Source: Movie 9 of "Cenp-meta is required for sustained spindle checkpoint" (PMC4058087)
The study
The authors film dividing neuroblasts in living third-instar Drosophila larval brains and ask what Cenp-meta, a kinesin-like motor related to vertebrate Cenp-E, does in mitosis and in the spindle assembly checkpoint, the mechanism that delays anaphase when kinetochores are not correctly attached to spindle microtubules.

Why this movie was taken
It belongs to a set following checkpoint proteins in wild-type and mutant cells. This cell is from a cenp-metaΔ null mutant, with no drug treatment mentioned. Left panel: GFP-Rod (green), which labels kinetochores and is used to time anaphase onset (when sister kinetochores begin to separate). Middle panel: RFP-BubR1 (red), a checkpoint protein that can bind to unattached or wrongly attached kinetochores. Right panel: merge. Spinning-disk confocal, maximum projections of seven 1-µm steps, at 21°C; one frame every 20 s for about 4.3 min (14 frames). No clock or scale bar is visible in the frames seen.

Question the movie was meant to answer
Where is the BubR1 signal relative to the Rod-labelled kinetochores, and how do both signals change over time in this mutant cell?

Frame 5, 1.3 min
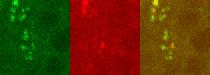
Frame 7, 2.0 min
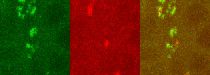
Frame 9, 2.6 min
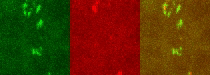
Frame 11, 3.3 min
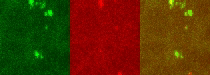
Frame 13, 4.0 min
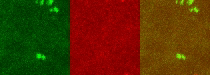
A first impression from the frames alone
Sisters separate while a nearby chain of kinetochores stays strongly BubR1-positive. Frames: the sister sets part from about 2.3 min and are nearly free of BubR1, but the upper chain keeps bright BubR1 together with Rod until about 3.3 min, when it starts leaving the field. Knowledge: BubR1-rich kinetochores normally signal improper attachment or tension and should help delay APC/C. Inference: if the chain belongs to this cell, either its BubR1 is not producing enough inhibitor, or the checkpoint is satisfied or bypassed without clearing it. The contrast with complete loss on the intervening chromosome within the same minute suggests that release depends on the local attachment state and is not a uniform anaphase switch. Ownership of the chain is the main uncertainty.

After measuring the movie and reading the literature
BubR1-bright chromosomes beside an anaphase probably belong to neighbour
While one fly neuroblast pulls its chromosomes apart, a nearby row of chromosomes keeps the checkpoint protein BubR1, but the row probably belongs to a neighbouring dividing cell (no cell border is visible to prove it), and the source paper already reports BubR1 kept on stray chromosomes in mutant cells entering anaphase.

Fly neuroblasts lacking Cenp-meta, the CENP-E-like motor, can enter anaphase with unaligned chromosomes. The first reader noticed that, as one such cell separates its sisters, a row of kinetochores just above stays bright for the checkpoint protein BubR1.

The deciding test cannot be run: no cell outline is recorded, and background averaging found no border. What follows about ownership is inference from one event.

The picture itself is real. Sister separation grows from 16 px at frame 7 to 43 px at frame 11. In frames 8-11 the row keeps a BubR1 peak of 82-85 with Rod on it, while the separating sets are at noise from frame 9. The chromosome between them falls from 81 at frame 7 to 25 at frame 10, with a remnant of 36 at frame 11, so its loss is not complete. The display ceiling and cropping prevent a decay rate for the row.

The row probably belongs to a neighbouring mitotic cell (about 70%). In 10 of 10 frames before it leaves view, the cropped upper group carries about as much Rod as the anaphase cell or more (1.06-2.99 times at the lowest threshold, 0.98 at the least favourable). In Movie 8 the undoubted polar kinetochore carries 0.11-0.26 of the rest up to early anaphase, and at most 0.43 later. The row's median distance from the spindle midpoint is 28-41 px before anaphase, beyond the 25 px at which the sister sets stop. Two measurements weaken this: 9-36% of the group's Rod lies inside 25 px, and 29-36% of the row does in frames 10-11. Rod also varies with attachment, and the control is one cell.

If the row were in this cell it would add little. In Movie 8, the only other mutant BubR1 film, polar BubR1 is 164 at anaphase onset, 150 one minute later and 33 by 2.3 minutes, with Rod still high. Retention at one minute was thus seen in 1 of 1 such films, and in 0 of 1 wild-type films. The Mad2 films show long-lived spots but I could not time their anaphase.

The paper states that BubR1 stays on unaligned kinetochores until late anaphase and supports a weak checkpoint with cyclin B loss starting 12.51 minutes before anaphase, against 2.88 in wild type. Its Fig. 3F, from this film, arrows only the intervening chromosome; the upper group is visible but unmarked.

Seen: a bright row beside a BubR1-poor anaphase. Untested: who owns it, its attachment, whether it signals, and what removes BubR1. The inference that release follows local attachment and not a cell-wide switch is therefore unsupported, and what survives is already the paper's result.

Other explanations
R1. Polar, unaligned chromosomes of the same mutant cell (about 27%). For: this is the paper's phenotype; in Movie 8 (one cell) polar BubR1 is 164 at anaphase onset (frame 14), 150 at +1.0 min, 108 at +1.3, 57 at +2.0, 33 at +2.3 min, with Rod 146-162 throughout, so brightness at +1 min is expected; part of the group overlaps the reach of the spindle. Against: Rod amount and distance. If true, it is still the reported result.

R2. Display ceiling or projection artefact (about 3%). Against: the chain is about fourfold above noise and co-localises with Rod.

R3. BubR1 release set by local attachment and not by a uniform anaphase switch (the first reader's inference). Untested: it needs chain and intervening chromosome in one cytoplasm plus an attachment readout. Even in Movie 8, loss over about 2.3 min fits falling Cdk1 or late attachment equally.

R4. BubR1 present but not producing enough inhibitor. Untested in this movie: no Mad2 or cyclin B here. The paper addresses it in other cells (Fig. 4).

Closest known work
PMC4058087 (opened; source) is the nearest. Same: BubR1 and Mad2 retained on unaligned kinetochores of cenp-meta neuroblasts entering anaphase, with a weak-checkpoint interpretation. Different: the upper chain is not discussed and decay is not measured.

PMC10109492 (passages opened). Budding yeast: in slippage checkpoint proteins stay on kinetochores at anaphase onset (87% of Cdc6-depleted mitotic cells kept at least half of Bub3). Same principle; different organism, protein and trigger.

PMC3969274 (passages opened). The checkpoint depends on Cdk1, making anaphase irreversible, in mouse oocytes and embryos; no polar BubR1 in neuroblasts.

PMC5155540 (passages opened). Same RFP-BubR1/GFP-Rod neuroblast system; passages read do not describe BubR1 retained in anaphase.

PMC7098889 (search excerpt only). Slippage through weakening kinetochore MAD2.

Left as new: nothing established. Only an unmarked object in a published panel and one Movie 8 decay curve measured here.

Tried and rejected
- Cell outline from drift-corrected, kinetochore-masked background averages: no reliable border.
- Chain decay rate: not usable because of display ceiling and top-edge cropping.
- Late right-arm BubR1 values (64 and 59 in frames 12-13): windows include the chain or other signal at the top edge.
- Claim that the group lies wholly beyond the final set position: withdrawn after a check.
- Mad2 spot score in Movies 5 and 6: a stationary spot in Movie 6 scores 6-15 up to frame 36 and about 4 afterwards, but anaphase cannot be timed, so it is not counted as a test.
- Pixel scale from the Fig. 3F bar: the panel is not an exact match to the movie crop, so distances stay in pixels.

